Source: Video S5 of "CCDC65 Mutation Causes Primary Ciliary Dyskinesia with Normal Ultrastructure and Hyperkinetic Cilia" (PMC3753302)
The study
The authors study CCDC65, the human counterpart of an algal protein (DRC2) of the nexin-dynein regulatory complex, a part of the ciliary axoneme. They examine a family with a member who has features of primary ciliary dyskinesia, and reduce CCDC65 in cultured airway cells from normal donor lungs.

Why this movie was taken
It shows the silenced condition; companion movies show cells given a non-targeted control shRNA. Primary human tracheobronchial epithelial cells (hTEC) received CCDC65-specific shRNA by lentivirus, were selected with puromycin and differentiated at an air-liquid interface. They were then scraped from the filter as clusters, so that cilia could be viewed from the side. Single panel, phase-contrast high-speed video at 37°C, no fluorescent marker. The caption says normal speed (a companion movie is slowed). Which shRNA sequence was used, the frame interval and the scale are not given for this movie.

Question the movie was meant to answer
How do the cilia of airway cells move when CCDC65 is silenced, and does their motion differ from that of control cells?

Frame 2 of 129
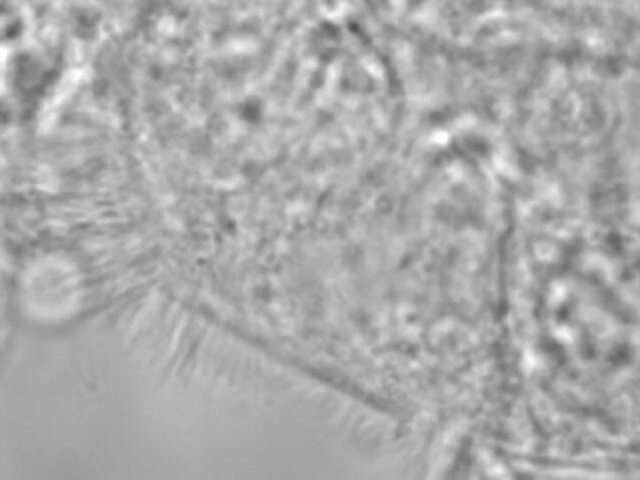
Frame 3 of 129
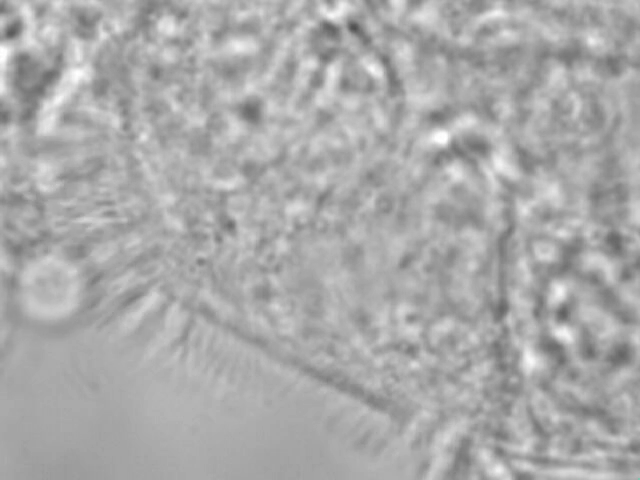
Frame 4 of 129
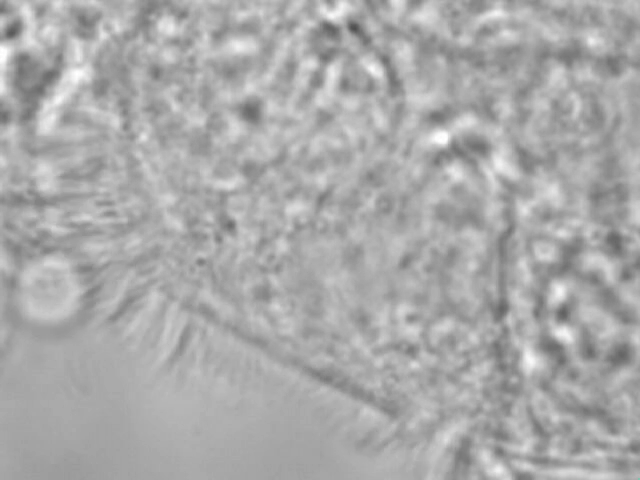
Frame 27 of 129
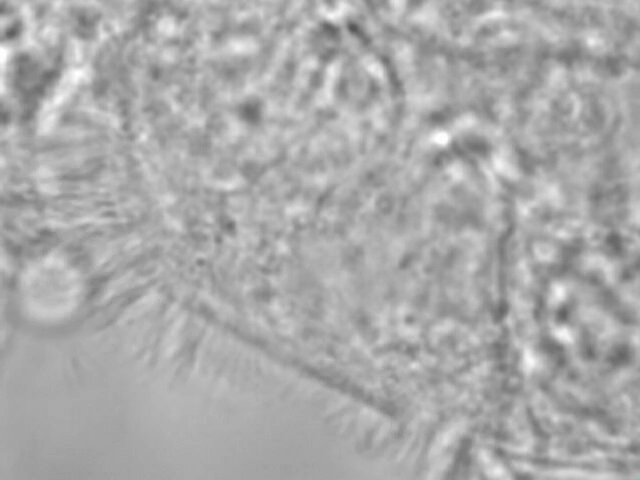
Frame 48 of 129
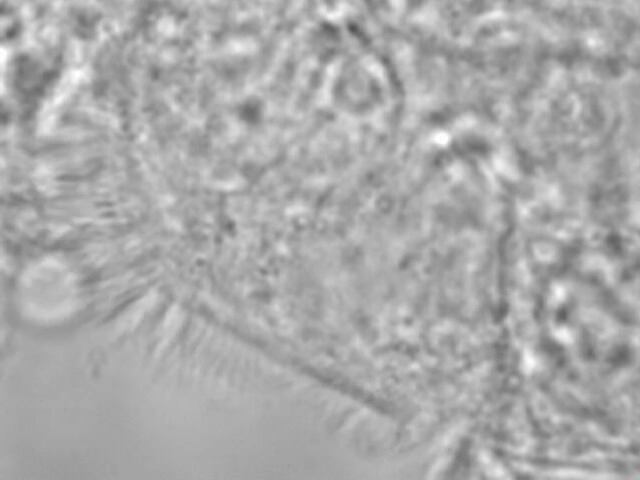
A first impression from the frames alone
Fast but shallow beating: the silenced cilia seem hyperkinetic rather than slow. Seen: moving shafts mostly swing as fairly straight units through a limited arc, and my earlier notes put the beat at about 2.3 to 3 frames, against about four to six frames in the control companion. Inference: if acquisition and playback rates match, loss of CCDC65 would raise tempo while limiting bending, as if dynein switching happens at a smaller bend. This contrasts with the GAS8 mouse trachea cited earlier, where moving cilia beat somewhat more slowly, so different subunits may affect tempo differently. The frame interval is not stated.

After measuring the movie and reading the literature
Silenced airway cilia beat fast and shallow
In one movie of airway cells silenced for the protein CCDC65 the cilia beat about twice as fast as in one control movie and seem to swing through a smaller arc, which is what the source paper itself reports.

First, what cannot be tested: there is one silenced and one control recording of cultured cells, no rescue and no stated capture rate, so cause and mechanism rest on the paper and not on these pixels.

The reader saw silenced cilia swinging quickly as fairly straight units through a limited arc. The tempo part is right for these two recordings. The arc part is probably right but weaker. The whole pattern is the source paper's headline.

In the silenced movie one beat takes about 2.3 frames in the tuft, 2.8 in the left cilia and 3.2 at lower right; in the control it takes 4.3 to 6. A beat of 2.3 frames is close to the sampling limit and could have been an alias. The slow movies settle this: each is a finer-sampled export of the same recording, with about four distinct images per normal-speed frame, and the ratio is equal in both pairs. There, 92 of 93 silenced windows with a clear peak beat at 8 Hz or more, against 13 of 144 control windows. Hz values assume that normal speed is real time.

For the arc, the range of shaft direction was 29.7 degrees in silenced cilia (36 points) and 46.0 in the control (30 points), with 33 of 36 silenced points below the control median. Against this, ranges overlap in the short slow movies, the control noise floor is higher, and the control is less cleanly side-on. Silenced shafts do look straight. I regard a smaller arc as likely, not established.

The paper's title says hyperkinetic, and its text reports raised frequency, stiffness and limited proximal bending, citing this movie. Figure 4 plots about 8 Hz in controls and 9-18 Hz with four shRNAs. One point sits badly with the paper's account: Figure S1 shows similar knockdown for shRNAs 1, 3 and 4, yet frequency differs widely. The patient movie also runs fast, mostly 15-17 Hz if filmed at 120 frames per second.

What remains is the reader's inference that dynein switches at a smaller bend, which nothing here tests, and that subunits differ in their effect on tempo. Gas8 mutant mouse cilia slow from 17.0 to 12.7 Hz, and cilia of one DRC1-deleted patient beat at 4.2 against 8.6 Hz. But GAS8 is itself lost in CCDC65 patient cilia, so the contrast is confounded. Matched human cultures lacking each subunit, filmed at one rate with rescue, would test it.

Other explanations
1. Different capture rates. For: hTEC rate not stated. Against: identical image ratios in both pairs, and values within the authors' group ranges. Equal export ratios do not strictly prove equal capture rates. About 5%.
2. Aliasing. Against: four-fold finer sampling shows the same fundamentals. Under 1%.
3. Field-to-field, donor or cell-health variation, or off-target shRNA effect, rather than CCDC65 loss. For: one field each; unequal frequency at similar knockdown. Against: the authors' 50 fields per group and the patient cells. About 15%.
4. For the arc only: view angle, focus and noise floor make the control look wider. For: checks. Against: visibly straight silenced shafts and 33 of 36 points below the control median. About 30%.
5. For the reader's added idea, that N-DRC subunits set tempo differently. For: Gas8 mutant mice 17.0 to 12.7 Hz; DRC1-deleted human culture 4.2 against 8.6 Hz, one patient. Against: GAS8 is itself lost in CCDC65 patient cilia, and the contrast mixes species and labs. About 20%, untestable here.

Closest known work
Nearest: PMC3753302 (source, opened), same claim for frequency and stroke. What is left as new: only my per-window numbers and the anti-alias check for this movie; no new biology.
PMC4966937 (opened): Gas8 gene-trap mouse trachea, most cilia static, movers rigid with a short wave and slower (12.7 against 17.0 Hz). Same shallow stroke, opposite tempo.
PMC13177200 (opened): human DRC1 deletion, reduced amplitude, stiff, slower in culture (4.2 against 8.6 Hz).
PMC11274998 (opened): CCDC39/CCDC40 loss, stiff, rapid, flickery beating with GAS8 absent; different genes, similar pattern.
PMC11910659 (opened): Drc1-4 and Drc7 knockout mice; the passages returned gave no beat frequency.
PMC3791264 and PMC3818796 (CCDC65 and DRC1 patient papers): tried, not in the open collection, not compared.

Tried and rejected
Aliasing: rejected. Mismatched export rates: ratios equal. Duplicated or spliced frames in S5 and S3: none. Kymographs along the cell surface: oscillations in silenced tufts, but control lines cut cilia obliquely, so no arc was taken. First orientation test on short slow movies: ranges overlapped, against the arc claim; repeated on the longer movies with static controls and on a sparse grid, where it favoured the claim. Some slow-movie windows first peaked at the 3 Hz cutoff; requiring a true local maximum removed these, leaving only 2 of 25 windows in the fringe between tufts, so I make no claim about that fringe. Patient S1 is looped and duplicated, so S2 was used.

